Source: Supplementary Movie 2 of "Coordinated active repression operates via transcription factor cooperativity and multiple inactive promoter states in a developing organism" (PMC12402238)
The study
The authors film transcription in single nuclei of living early Drosophila embryos and combine this with mathematical modelling, to study how the transcription factor Snail controls the activity of its target genes over time.

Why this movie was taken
It shows one Snail target gene, short gastrulation (sog), for comparison with the snail gene. The embryo carries one sog copy tagged with MS2 (label: sogMS2). MCP-eGFP (green), supplied by the mother, binds the MS2 RNA, so a bright green dot in a nucleus marks a site of active sog transcription; diffuse green is unbound MCP-eGFP. Histone His2Av-mRFP (red) marks nuclei and chromosomes. Single panel, nuclear cycle 14 (label: Nc 14), beginning at mitosis. The view is the ventral/lateral region of the embryo, including the ventral furrow. Confocal (Airyscan) stacks of 30 planes, 0.5 µm apart, one about every 6.35 s; the frames are probably projections. The printed clock (apparently min:s) runs from 00:06 to 48:02. No scale bar is visible.

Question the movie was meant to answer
When and where in the imaged region is sog transcribed during nuclear cycle 14, and does this change with time?

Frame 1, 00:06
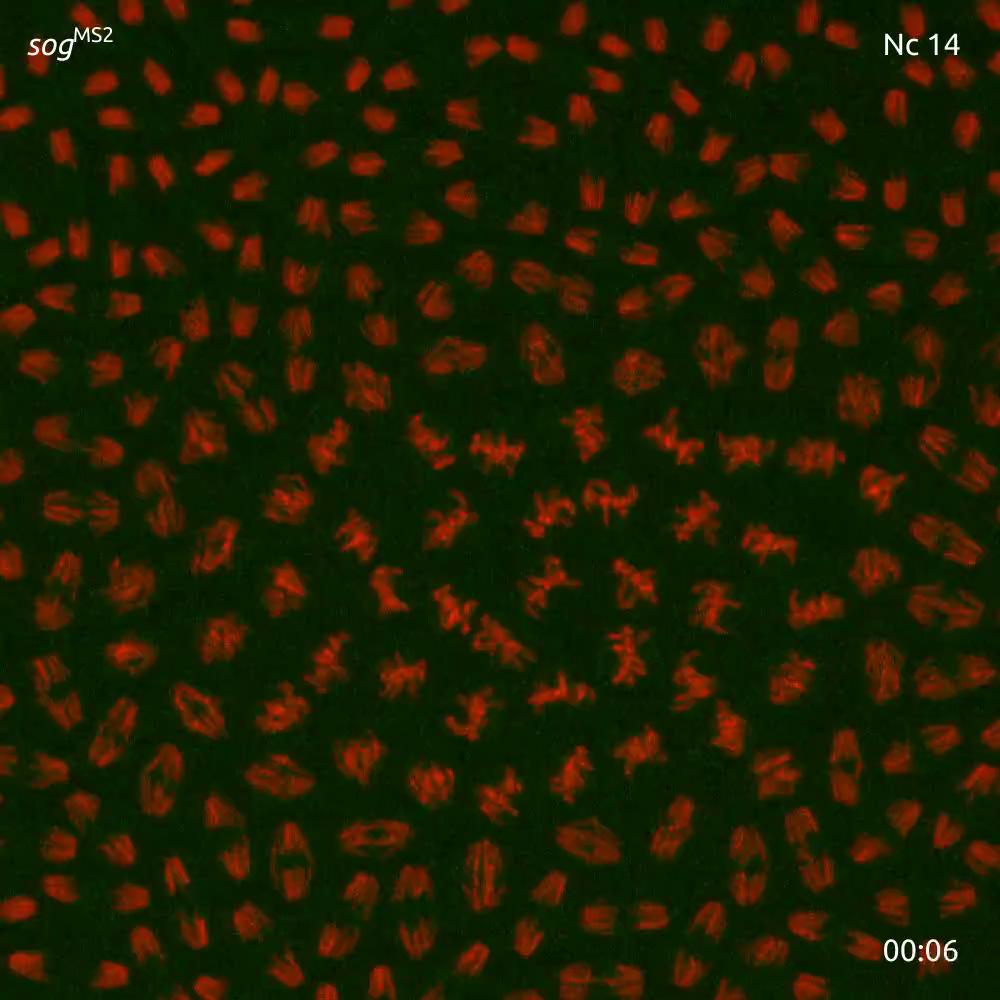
The nuclei of this syncytial embryo share one cytoplasm and are finishing their thirteenth division, the last before the long interphase of cycle 14, when cell membranes enclose them. Division is sweeping through as a wave: His2Av-mRFP shows chromosomes still condensed at or near metaphase in a central patch, sister sets separating in anaphase around it, and compact, paired daughter sets farther out. The wave is therefore converging on the centre. In other work such waves come from Cdk1 activity coordinated through the common cytoplasm.

No sog transcription sites are visible, and MCP-eGFP is only faint and diffuse. This fits the known shutdown of transcription in mitosis, when condensed chromatin sheds most polymerase and unfinished transcripts are aborted. It says nothing yet about which nuclei can express sog.

From earlier studies, Dorsal and Zelda activate sog across a broad ventrolateral domain, while Snail represses it in the ventral mesoderm, confining it to the neurogenic ectoderm. Snail protein has to build up and act, so ventral nuclei may fire sog briefly before falling silent. MS2 dots, each reporting nascent RNA on the single tagged copy, will test this nucleus by nucleus. The mesoderm cannot be identified yet.

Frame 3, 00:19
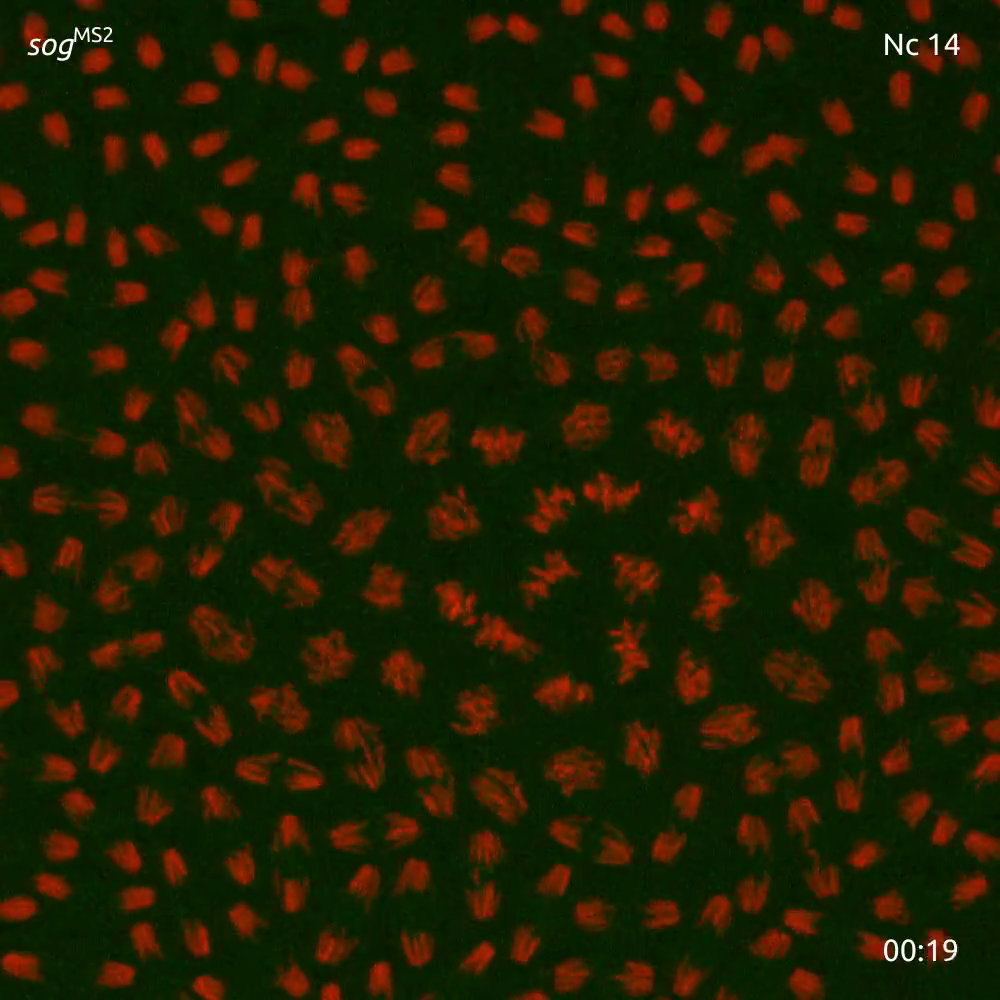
The anaphase wave keeps closing on the centre, confirming its inward direction: in 13 s about one to two more rows of nuclei have split their chromatids. His2Av-mRFP shows many plates that were compact at 00:06 now loosened or pulled into two sets, leaving only a small central cluster near metaphase. At each nucleus, APC/C probably triggers destruction of securin and cyclin B, freeing separase to cut cohesin. In other work, anaphase waves follow the earlier Cdk1 wave after a fixed delay, so nuclei here may be running on timers already set rather than triggering their neighbours.

Outer daughter sets have drawn in their trailing arms and become more compact, as expected in late anaphase to telophase. A few sister pairs are still joined by thin chromatin strands, probably long arms still disentangling.

No sog MS2 dots appear, even in the most advanced daughters. Because those daughters have a head start of at least tens of seconds, early differences in sog onset could partly reflect mitotic timing rather than Snail.

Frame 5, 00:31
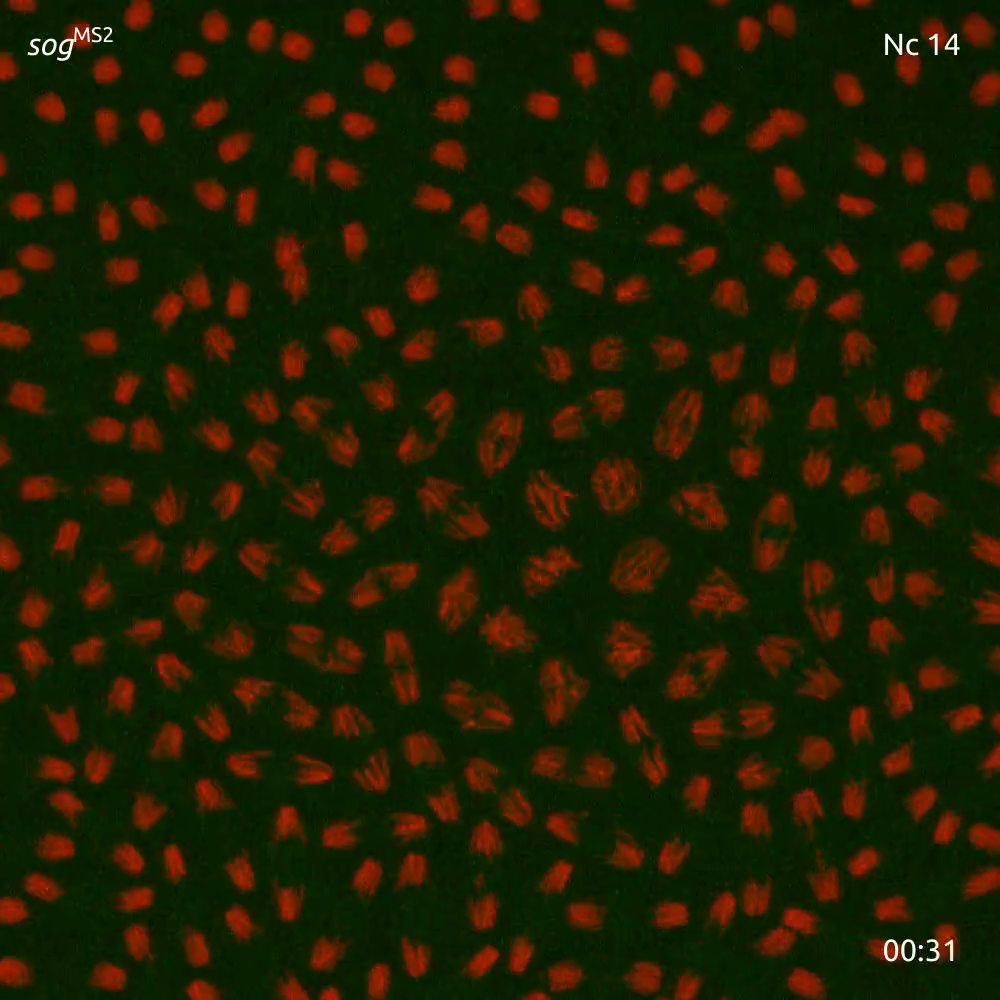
The wave has all but closed: over these 12 s nearly all of the last central nuclei have begun anaphase, with His2Av-mRFP showing their plates opened into parallel chromatid arms or two parting sets, and only one or two central nuclei still near metaphase. Around them, the sets that were parting at 00:19 are now farther apart, and some trailing strands between sisters have retracted, so those arms were slow to disentangle rather than stuck.

The outer daughters are shifting bodily away from the late-dividing centre, most clearly on one flank. Elongating anaphase spindles probably push their neighbours through the shared cytoplasm, perhaps helped by the cortical flows described after mitosis in other work. Tracking sog by nucleus will have to allow for this drift.

The earliest daughters are becoming smoother and rounder, consistent with telophase, but their chromatin is still compact. No sog MS2 dot is visible, so transcription has not detectably restarted anywhere.

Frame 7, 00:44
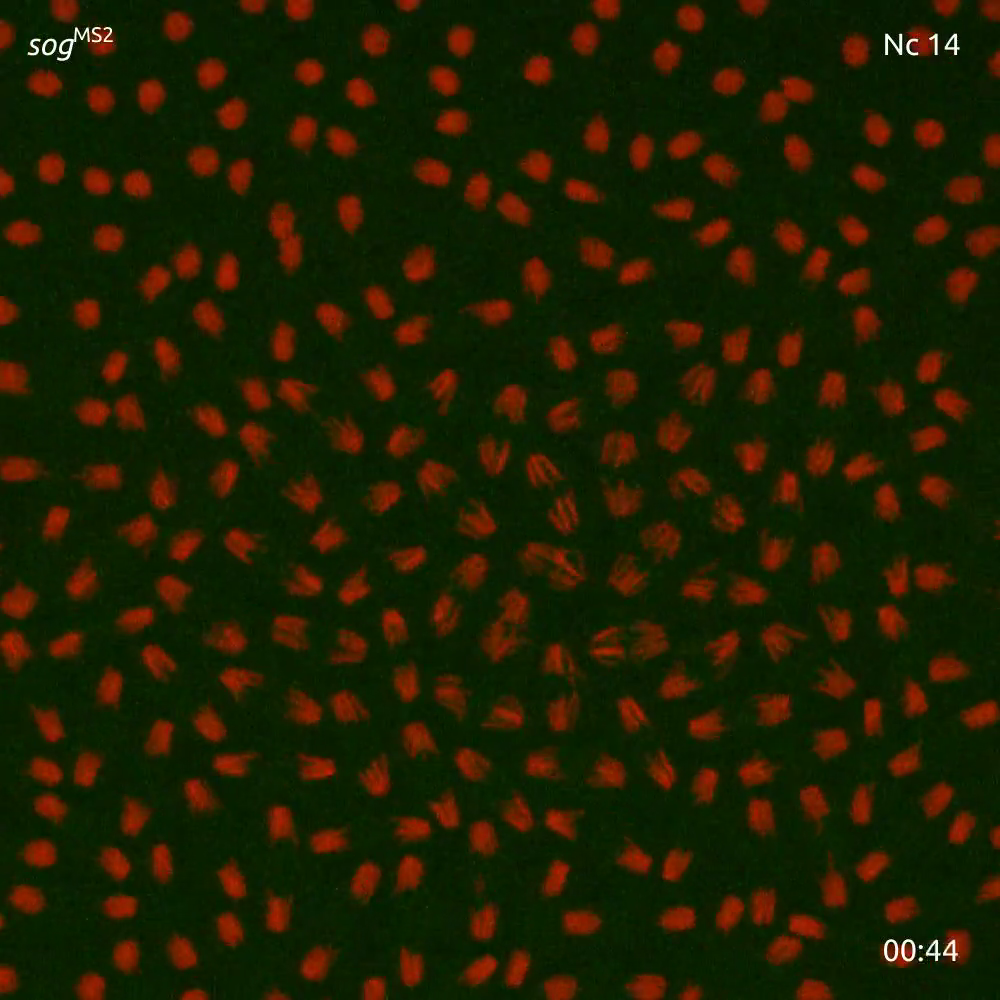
The anaphase wave has finished: every nucleus in view has now split its chromatids. The last central plate still compact at 00:31 opened within about 6 s and is now two parting sister sets, and only a few central pairs still overlap. Such speed suggests that cohesin cleavage releases the chromatids abruptly, with kinetochore pulling and spindle elongation then separating them.

Behind the wave, the most advanced daughters have withdrawn their trailing arms and become rounder. This is probably telophase, with the nuclear envelope about to re-form or re-forming, though His2Av-mRFP cannot show it.

The layer is spreading outward on every side, but unevenly. Over 13 s, daughters on the most advanced flank moved outward by about a nuclear width, those on the two lateral sides by about 0.4 of a width, and those on the opposite flank by about a quarter. Elongating central spindles pushing on their neighbours would give a roughly radial spread; the asymmetry suggests that earlier division, a cortical flow or a whole-layer shift adds to it.

There is still no sog MS2 dot. The outermost nuclei lead the central ones by at least 40 s, a lag to subtract when comparing sog onset.

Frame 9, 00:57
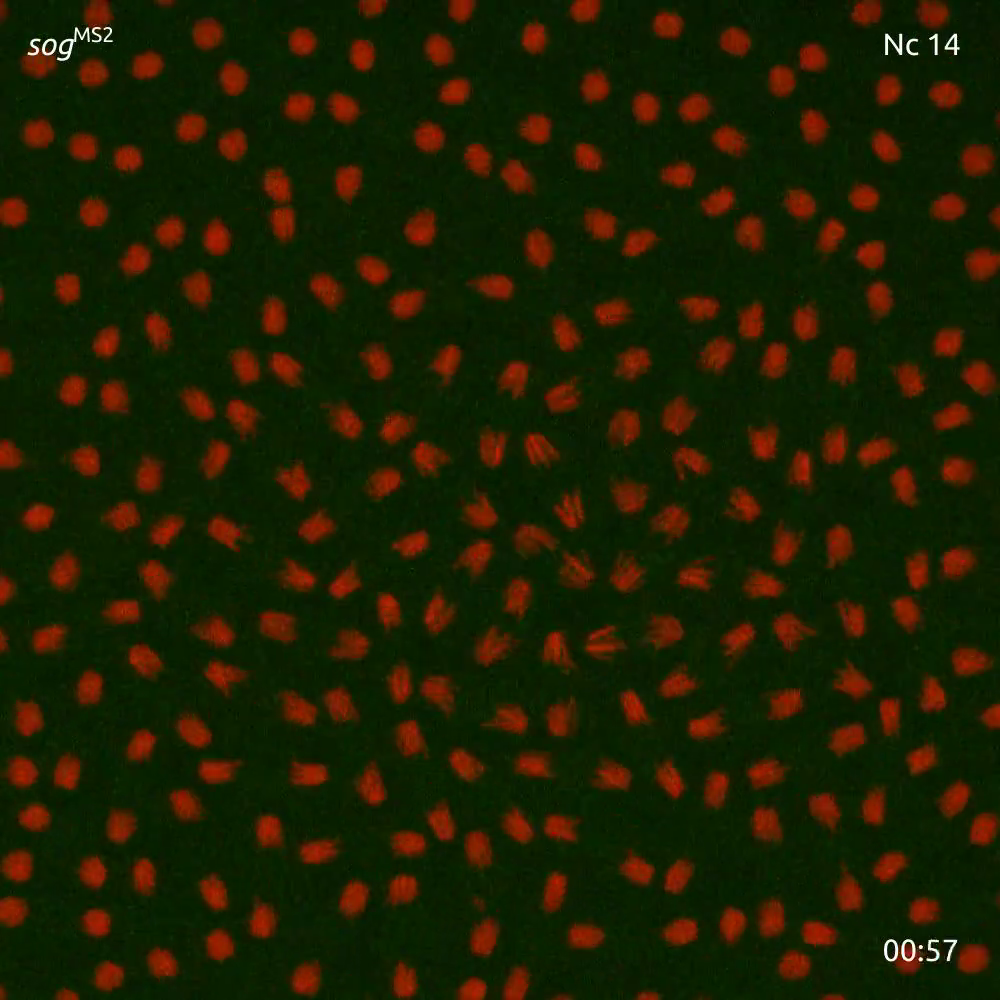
The last sister sets are being driven apart, probably by anaphase B, in which kinesin-5 slides overlapping microtubules and lengthens the spindle. The central pairs that still overlapped at 00:44 now have clear cytoplasm between most of them. Their trailing chromosome arms are still splayed, while farther out His2Av-mRFP shows the arms drawn in and the chromatin rounding up.

The layer keeps spreading in the same uneven, roughly radial way. Daughters on the most advanced flank moved outward by about a nuclear width in 13 s, those on the two lateral sides by a little over half a width, and those on the opposite flank by about 0.4. The flanks that lagged are therefore speeding up while the advanced flank holds its pace, as expected if spindles push on their neighbours in the order in which they began to lengthen. A shift or flow of the layer could still add to the asymmetry.

No sog MS2 dot appears, and MCP-eGFP stays faint and diffuse, so even the earliest daughters have not visibly resumed transcription.

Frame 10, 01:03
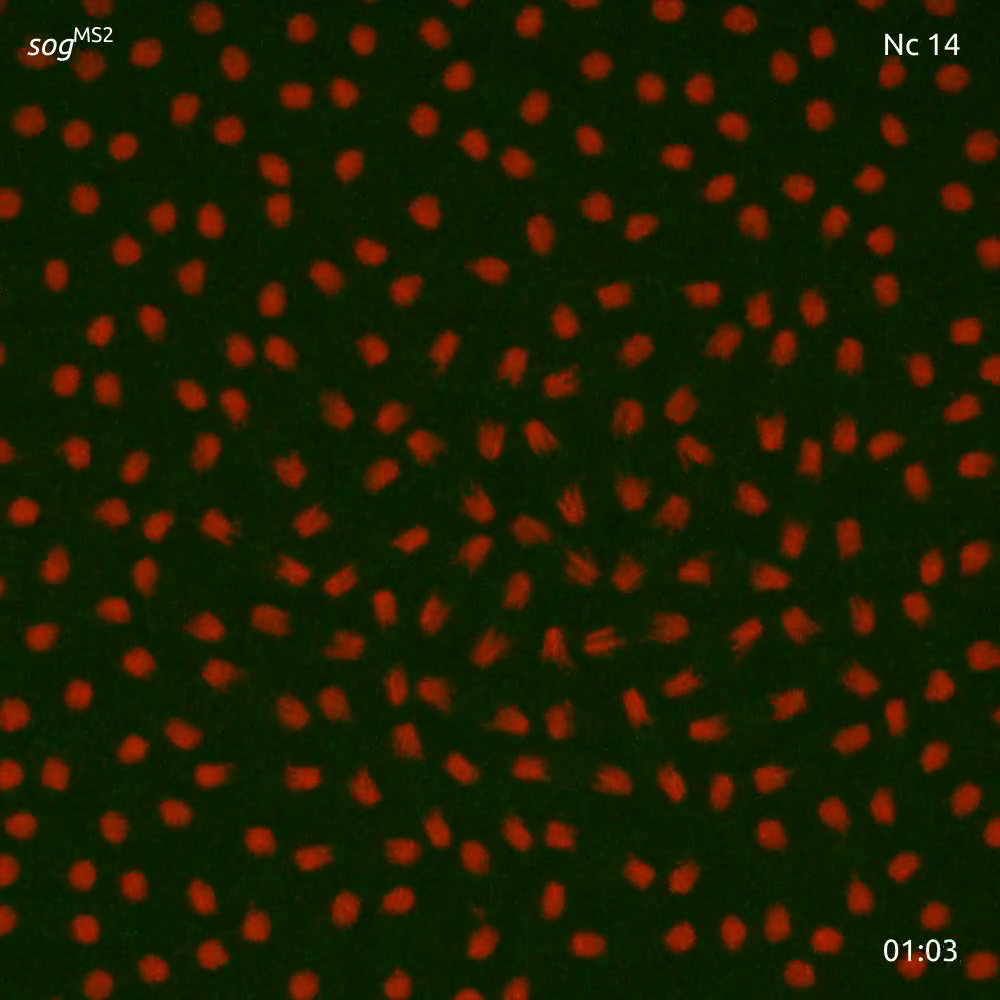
The daughter chromosomes are now packing into single masses, the step that lets one nuclear envelope enclose each set. Around the late-dividing centre, several sets that trailed ragged arms 6 s ago have smoother His2Av-mRFP outlines, while the very last to divide still have splayed arms. Farther out, most sets are rounded. In other cells, condensin and a chromosome-binding barrier protein (BAF) help gather arms into one mass, and probably do so here too.

The layer keeps spreading outward, by about half a nuclear width in 6 s on the most advanced flank, a third on the lateral sides and a fifth on the opposite flank. Toward the advanced flank, displacement grows with distance from the nearly still centre, so the intervening layer is stretching rather than sliding as a sheet. Adding up the lengthening of many spindles could do this, but a cortical or cytoplasmic flow could too.

One daughter on the least advanced flank has a scrap of chromatin lying just outside its rounded mass, on the side facing the centre, probably an arm or fragment left behind as the set packed.

No sog MS2 dot is visible, as expected while chromatin remains compact.

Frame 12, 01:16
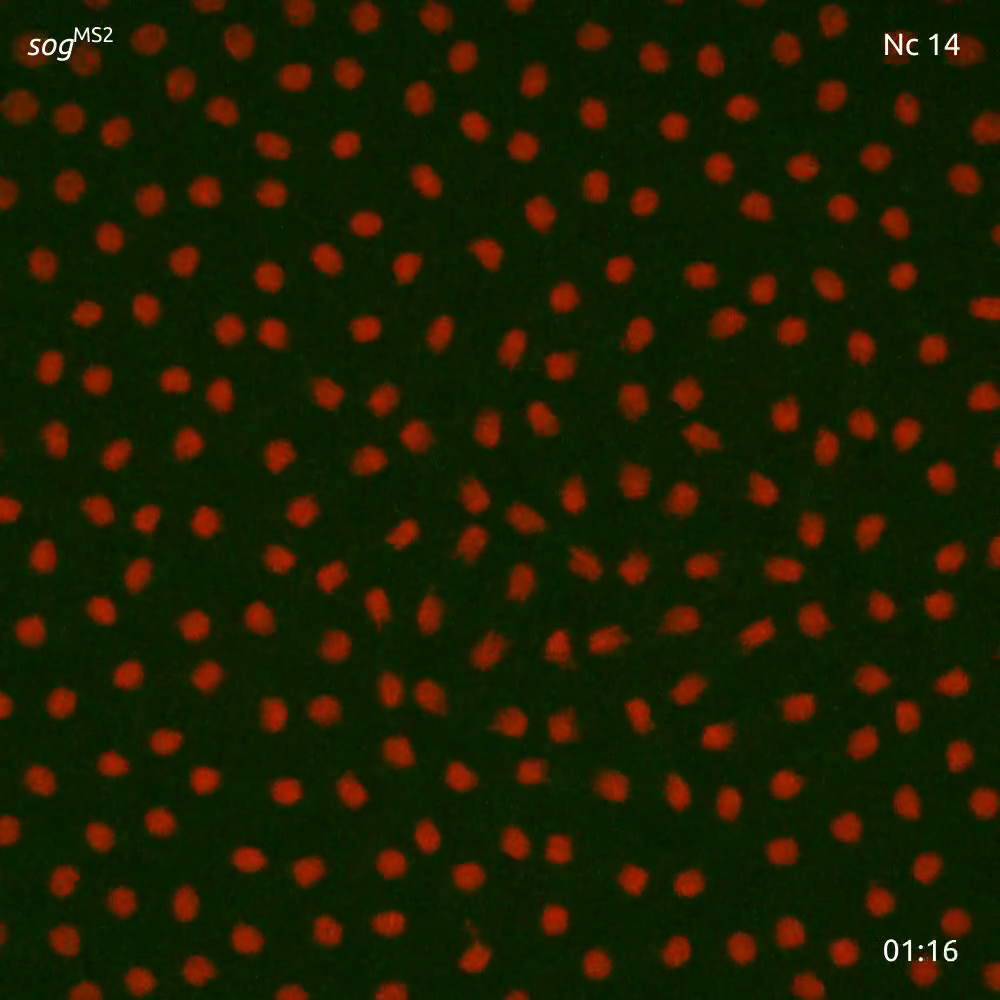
The wave of telophase packing has now reached the late-dividing centre. His2Av-mRFP shows most central sets that carried splayed arms at 01:03 pulling them in and becoming compact, leaving only a few ragged ones. Toward the most advanced edge, some nuclei look slightly larger and dimmer. They may be starting to import protein and decondense behind a re-formed envelope, though tissue curvature could also dim them.

One daughter on the least advanced flank still trails a separate scrap of chromatin that moves with it while its neighbours have rounded up. It is probably a lagging chromosome arm or fragment. In other work, nuclei with damaged or missegregated chromosomes are often dropped into the yolk.

The layer is still spreading around a nearly still centre, but more slowly on the advanced flank (under a nuclear width in 13 s) and at a more similar pace elsewhere. That fits spindles finishing elongation earlier there, though a fading flow is possible.

No sog MS2 dot is visible.

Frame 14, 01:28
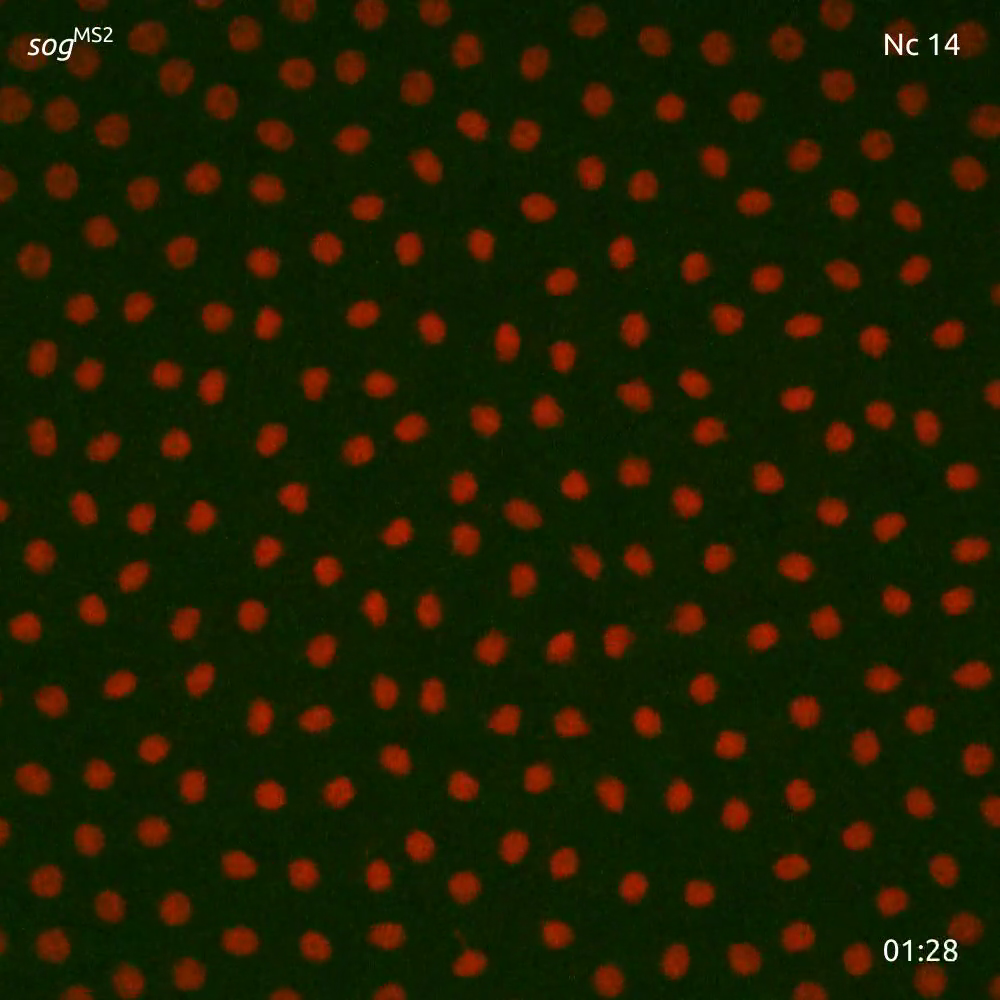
The earliest daughters are now re-entering interphase. On the most advanced flank, many nuclei have grown rounder, larger and dimmer in His2Av-mRFP over 12 s, and several now show a paler middle. Because individual nuclei swell while barely moving, decondensation explains the dimming better than curvature alone. They are probably importing protein through newly resealed envelopes, though MCP-eGFP shows no clear nuclear accumulation. The paler middle may be a region that chromatin has not yet filled.

The late-dividing centre is still catching up: most ragged sets have become smooth and compact, and a few keep short tails. The daughter trailing a chromatin scrap still carries it, so the defect has outlasted its neighbours' packing.

Spreading is dying out everywhere. Over 12 s it carries nuclei only about a quarter of a nuclear width on the most advanced flank, a fifth on the opposite flank and about 0.3 to 0.4 on the lateral sides. The advanced flank, which had been the fastest, has slowed most and is almost at rest by 01:28. This fits spindle elongation ending first where division began, although a fading flow could contribute.

No sog MS2 dot is visible, even in the swelling nuclei.

